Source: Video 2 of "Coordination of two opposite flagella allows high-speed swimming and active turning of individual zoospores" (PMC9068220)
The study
The authors film zoospores of the plant pathogen Phytophthora parasitica (isolate 310) swimming in water and combine tracking, high-speed imaging and modelling to describe how they move and change direction. A zoospore is a single swimming cell with an ellipsoidal body about 9 by 5 µm and two flagella, one anterior and one posterior.

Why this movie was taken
It accompanies the analysis of swimming tracks and turning angles. Zoospores swim in an open film of water about 100 µm thick on a glass slide, without a coverslip, so they can come close to the air above. This movie follows one zoospore near the water/air interface. Single greyscale panel, apparently transmitted bright field; no fluorescent marker, no treatment stated. The printed clock runs from 0 to 100 ms; the objective and frame rate of this movie are not stated. Scale bar 10 µm.

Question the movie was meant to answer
How does a zoospore move when it is near the water/air interface, and what happens to its speed, direction and appearance there?

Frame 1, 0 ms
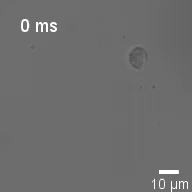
A Phytophthora zoospore is a wall-less, single-nucleus swimming cell that carries the pathogen through water to a host, living on stored reserves. Its two flagella are inserted in a groove along the ventral face. The anterior flagellum bears stiff hairs (mastigonemes) that reverse the thrust of its wave, so it pulls the cell forward, while the smooth posterior flagellum pushes the same way (PMC7718214). In open water the body usually rolls as it advances, giving a helical path. A nearby air surface changes the drag on the body and flagella and could limit that rolling, so the movie asks what happens to speed, heading and appearance there.

At 0 ms the zoospore is intact and alone, with a rounded-ovoid body roughly 9 by 11 µm. That is broader than the stated 9 by 5 µm, but a freely swimming zoospore in another movie of the study also has an outline well over 5 µm wide, so the width alone does not show which face is seen. The cytoplasm is granular, consistent with packed vesicles and organelles. A dark line crosses the body near its rounder end and continues along one side; it may be the groove edge, though this is a guess. Neither flagellum is resolved, so one frame cannot show whether they are beating, which end leads, or how close the cell is to the air.

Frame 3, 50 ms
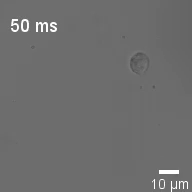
The zoospore is swimming slowly, advancing about 3 µm with the end that looked narrower at 0 ms in front, though its course runs some 20 to 30° to one side of that end. That averages near 55 to 60 µm/s, about a third of the roughly 170 µm/s common among moving cells in the study's thin-film movie; Phytophthora zoospores can reach 250 µm/s (PMC7718214). A cell this small stops almost instantly without thrust, so at least one flagellum was probably working during the interval, although neither is resolved. Nearby specks stayed put, which argues against stage drift but not against flow at the cell's own depth.

The body looks rounder, and its granules have shifted while the dark line across it is still recognisable. The cell has probably rolled or tilted only slightly, though a small focus shift could do the same. A full turn between these two views is unlikely, because a freely swimming zoospore in another movie of the study takes roughly 0.6 s per turn of its helix. Altered drag, weaker beating or an unseen pause could each explain the low net speed.

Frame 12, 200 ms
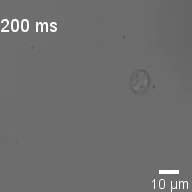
The zoospore keeps swimming slowly while its course bends about 25°, toward the direction its leading end already pointed. It covers about 9.5 µm in 150 ms, or roughly 65 µm/s, with successive 50 ms advances of about 2.7, 3.3 and 3.7 µm. This makes a long pause an unlikely cause of the low speed and favours sustained but weak net thrust, or beating against altered drag near the air surface. The early mismatch between body and course has largely gone by 200 ms, although the axis of so round a cell is uncertain.

The cell is also changing depth or pitch: its interior goes from clearly darker than the water to nearly matching it, as expected when a transparent body passes through the focal plane. A notch appears in the outline near the trailing end at 100 and 150 ms and is gone at 200 ms, while the granule pattern shifts. It could be one end of the ventral groove carried round by a partial roll, or a level of the cell briefly brought into focus, so rolling cannot be separated from the depth change here.

By 200 ms the cell overlaps a speck that stays in place, so that speck probably lies at another depth and cannot rule out flow around the cell.

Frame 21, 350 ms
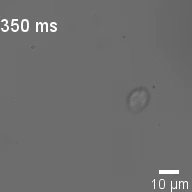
The zoospore holds a steady, slow swim, advancing about 9 µm in 150 ms (roughly 61 µm/s) in near-equal steps of about 3 µm. The slight rise suggested earlier does not continue, so at this sampling thrust and drag appear balanced, with no visible stop.

The cell body turns gradually: by 350 ms its long axis lies some 20 to 25° from the direction of travel, while its track bends only slightly toward the side to which the leading end points. This could be the start of a gentle turn, or a wobble that the course largely averages out; an uneven flagellar beat or the nearby air surface could produce either.

A dark cleft running back from the leading end, to one side of the midline, is visible at 250 and 300 ms and is still there, though blurred, at 350 ms. It may be the ventral groove. Its steady place over 100 ms suggests little rolling in this interval. The interior is now paler than the water inside a broad dark rim, the reverse of its appearance at the start, so the cell has passed through the focal plane and its larger outline need not mean swelling.

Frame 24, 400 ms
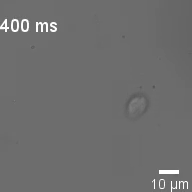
The zoospore keeps swimming with no sign of stopping or a sharp turn, advancing about 3.1 µm in 50 ms (roughly 62 µm/s), within measurement error of its earlier pace. Flagellar thrust is therefore probably still being sustained, though neither flagellum is resolved.

The body holds its oblique tilt, some 25° off the course, yet this step runs in the same direction as the one before. The cell is thus moving slightly sideways relative to its own axis, and neither a gentle turn nor a wobble that averages out is favoured yet.

The leading end is now softer than the trailing end and the dark rim is still broad, so the cell has probably pitched or drifted further out of the focal plane. The larger outline is therefore a poor measure of body size, and whether the cell is moving toward or away from the air surface cannot be told.

A speck reappears behind the cell, undisplaced after the cell passed across it, which strengthens the view that it lies at another depth.

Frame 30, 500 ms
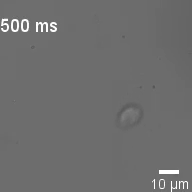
The zoospore is now turning while it swims: its long axis rotates roughly a further 15 to 20° over 100 ms, and its course bends the same way. The second 50 ms step points clearly further toward the side the leading end faces than the first, so that by 500 ms the course nearly matches the axis. Body rotation thus appears to come first, with the course then catching up, which supports a gentle turn.

The cell covers about 6 µm in 100 ms (roughly 60 µm/s), with no visible stop, so thrust is probably sustained throughout. In open water, Phytophthora zoospores also tumble, their speed plummeting while they reorient by 30 to 180° (PMC11554144); this turn looks different. A lopsided flagellar beat, or a torque arising because the nearby air surface makes drag uneven, could steer it, but neither flagellum is resolved.

The granules blur while the broad dark rim persists, consistent with further defocus through pitching or a depth change. The dark cleft at the leading end keeps its place on one side of the midline, which suggests little rolling.

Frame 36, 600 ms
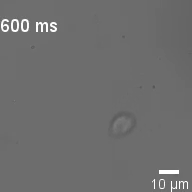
The zoospore has finished reorienting for now and swims along its new heading. Its long axis rotates little over this 100 ms, and the course stays close to the heading it reached by 500 ms, swinging back by about 10° at 550 ms and forward again at 600 ms. It lies within roughly 10 to 15° of the axis. This fits the earlier reading that the body turns first and the track follows, and suggests that the turning torque has weakened or balanced out.

Thrust is probably still sustained, because the cell advances about 5.7 µm (roughly 57 µm/s) with no visible stop between the two steps. It has therefore changed direction without a clear loss of speed at this sampling, although brief beat changes would be missed and neither flagellum is resolved.

The pale granular core changes only slightly and the dark cleft near the leading end is still visible, consistent with little rolling. The wide dark rim and soft leading end also persist, so the cell probably stays tilted or out of focus rather than returning to its earlier depth.

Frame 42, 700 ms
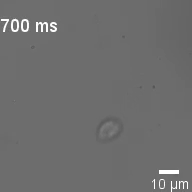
The zoospore's course keeps bending while its body does not: the long axis holds nearly constant, whereas the 100 ms displacement swings past it and now runs about 15 to 20° to its far side. The course had lagged behind the axis until now, so the alignment near 600 ms was a crossing point and the body does not simply lead the course. The cell probably slips sideways because its thrust is not directed along the body, or because an out-of-plane tilt hides its true axis. Flow at the cell's own depth is also possible.

Its pace may be rising: it covers about 7 µm (roughly 70 µm/s), with the second 50 ms step longer than the first, about 4.1 versus 2.9 µm. Stronger beating or reduced drag would explain this, but two steps on a soft outline are weak evidence.

The granular core keeps much of its pattern. The dark cleft near the leading end now lies nearer the midline than at 500 ms, which suggests a slow roll or a slight change of tilt.

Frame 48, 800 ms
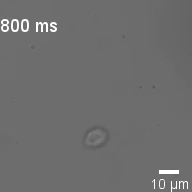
The zoospore now swims a little faster, and its course swings back across its body axis. It covers about 7.7 µm in 100 ms (roughly 77 µm/s) in two similar steps of about 3.9 µm. With the longer step before them, this makes the rise from about 60 µm/s more convincing than it was at 700 ms. Stronger beating or lower drag could explain it. The cell may also be travelling more nearly in the image plane, which would raise its apparent speed without extra thrust.

The course turns back by about 20° at 750 ms, against the direction of the earlier turn, then forward again by about 15° to lie close to the long axis at 800 ms. The body itself rotates only about 10°. The sideways slip seen at 700 ms has therefore reversed and then vanished, which fits a side-to-side wobble about a gently curving path rather than a steady slip.

The dark patch near the leading end now sits inside the pale core, close to the midline, and its slow shift suggests only gradual rolling. The dark rim persists although the granules look a little crisper, so the cell has not clearly returned to focus.

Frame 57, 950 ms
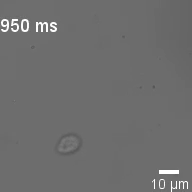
The zoospore is speeding up without stopping: it covers about 14 µm in 150 ms (roughly 95 µm/s), with 50 ms advances of about 3.5, 5.4 and 5.4 µm. The last two exceed 100 µm/s, yet they remain well below the roughly 170 µm/s common in the study's thin-film movie. Stronger beating, lower drag or motion lying more nearly in the image plane could each contribute.

The sideways slip returns and then ends: the course runs some 25° off the long axis until 900 ms, then swings back by about 25° until it lies along the axis, while the body hardly turns. This repeats the swing seen at 750 ms, so the course is wobbling across a nearly fixed body axis. Off-axis thrust that varies in time, a shallow helix seen from the side, or flow in the open film could produce it.

The granules and rim have sharpened slightly, so the cell has probably moved or pitched back toward focus. A darker patch near the leading end keeps its place on the midline throughout, which suggests little rolling over these 150 ms.

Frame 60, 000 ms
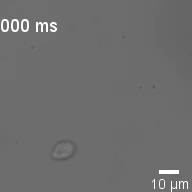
The zoospore is still swimming without a stop, but this step is shorter. It advances about 4.1 µm, or roughly 80 µm/s if this is 50 ms after the last frame. The clock reads 000 ms, but the cell continues directly from its last position, so this is almost certainly 1000 ms with the first digit cut off. One shorter step cannot separate weaker thrust from motion tilting out of the image plane.

The long axis barely turns and the tapered end still leads, while the course swings a further 20° the same way, past the axis, and now runs some 20 to 25° off it on the opposite side from 900 ms. The slip has therefore reversed sign rather than persisted. A constant off-axis thrust would not do this; a wobbling thrust direction, a helical path seen from the side, or flow at the cell's depth could. The granules shift and soften slightly, but the darker patch stays near the leading end, still suggesting limited rolling.

Over about one second, this zoospore covers roughly 70 µm, changing heading with no visible stop. Without resolved flagella, the air surface remains only a possible cause.

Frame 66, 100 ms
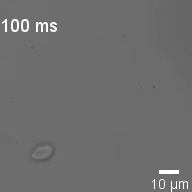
The zoospore is swimming at about its fastest, advancing about 10.5 µm in 100 ms (roughly 105 µm/s) in steps of about 4.8 and 5.7 µm. The easing at 1000 ms was therefore brief or partly motion out of the image plane. This is still little more than half the roughly 170 µm/s common in the study's thin-film movie. Stronger beating, lower drag or motion lying more nearly in the image plane could explain the gain.

The course swings sharply back, by about 40° in the first step and a further 10° in the second, while the long axis barely turns. It crosses the axis again and ends some 25° off it on the other side. Together with the swings at 750, 900 and 1000 ms, this makes a side-to-side wobble of the track, about 1.5 µm either way and roughly 200 ms per cycle. A steady off-axis thrust would not reverse like this; a cyclic change in thrust direction, a helical path seen from the side, or unsteady flow in the open film could produce it.

The pale core narrows slightly, and the darker patch near the leading end draws out into a streak along it. This suggests a small roll, perhaps bringing the groove into view.

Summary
A Phytophthora zoospore is a wall-less cell driven by two flagella: the hairy anterior one pulls and the smooth posterior one pushes the same way (PMC7718214). Water drag stops so small a cell almost instantly without thrust, so its continuous movement here implies near-continuous beating, although no flagellum is resolved.

From 0 to 650 ms the zoospore swam at about 60 µm/s. Its course bent about 25° by 200 ms, ran nearly straight to 400 ms, then followed a body rotation of about 40° made between 200 and 500 ms, with no visible stop or slowing. From about 650 ms it sped up, averaging about 74 µm/s over 600–800 ms and 96 µm/s over 800–1100 ms. The last clock reads 100 ms, almost certainly 1100 ms with a digit cut off.

Altogether the cell travelled about 80 µm. Its averaged heading turned by roughly 100°, but its body axis by only about 50°, and after 700 ms the course swung back and forth across that axis. The cell passed through the focal plane in the first 300 ms. A dark cleft, probably the ventral groove, then stayed near the leading end and drifted slowly to the midline, which fits slow rolling.

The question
This movie answers the question partly. The zoospore keeps swimming along a broad curve with no visible stop or sharp turn, and later wobbles from side to side. It starts near 60 µm/s and ends near 105 µm/s. Both are slow beside the roughly 170 µm/s common in the study's thin-film movie and the 230 µm/s of its free swimmer. It appears first as a dark, granular oval, then as a pale one with a broad dark rim, narrowing slightly at the end. That free swimmer also stays broad, but its width and granules change rhythmically as it rolls; this cell shows no such rhythm.

Distance from the air is not measured, the comparisons are single movies and the flagella are unseen, so the interface's causal role remains unproven.

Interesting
1. After 700 ms the course swings 20–50° across a nearly fixed body axis, about every 200 ms, moving the cell about 1.5 µm either way at most. I am sure of the swings, not the cause. A cyclic thrust direction, a helix seen from the side or unsteady flow in the open film could do it. Imaging the flagella with tracer beads at the cell's depth would separate these.

2. The cell seems to roll much less than a free swimmer. The leading-end cleft takes several hundred milliseconds to reach the midline, whereas the study's free swimmer completes a turn of its helix in about 0.6 s. Confidence is moderate, because defocus hides detail from 350 to 700 ms. Three-dimensional tracking with roll and beat frequency would test it.

3. The slow speed has a parallel: Tetrahymena is trapped and considerably slowed at the water/air surface (PMC3794946). The later speed rise, with partial refocusing, may mean this zoospore is moving away, or simply levelling out. The broad curve, with a radius of about 50 µm, could reflect a surface torque or a lopsided beat. Confidence is low for both. Comparing speed and turn direction in many cells at the air surface, glass and mid-depth would help.

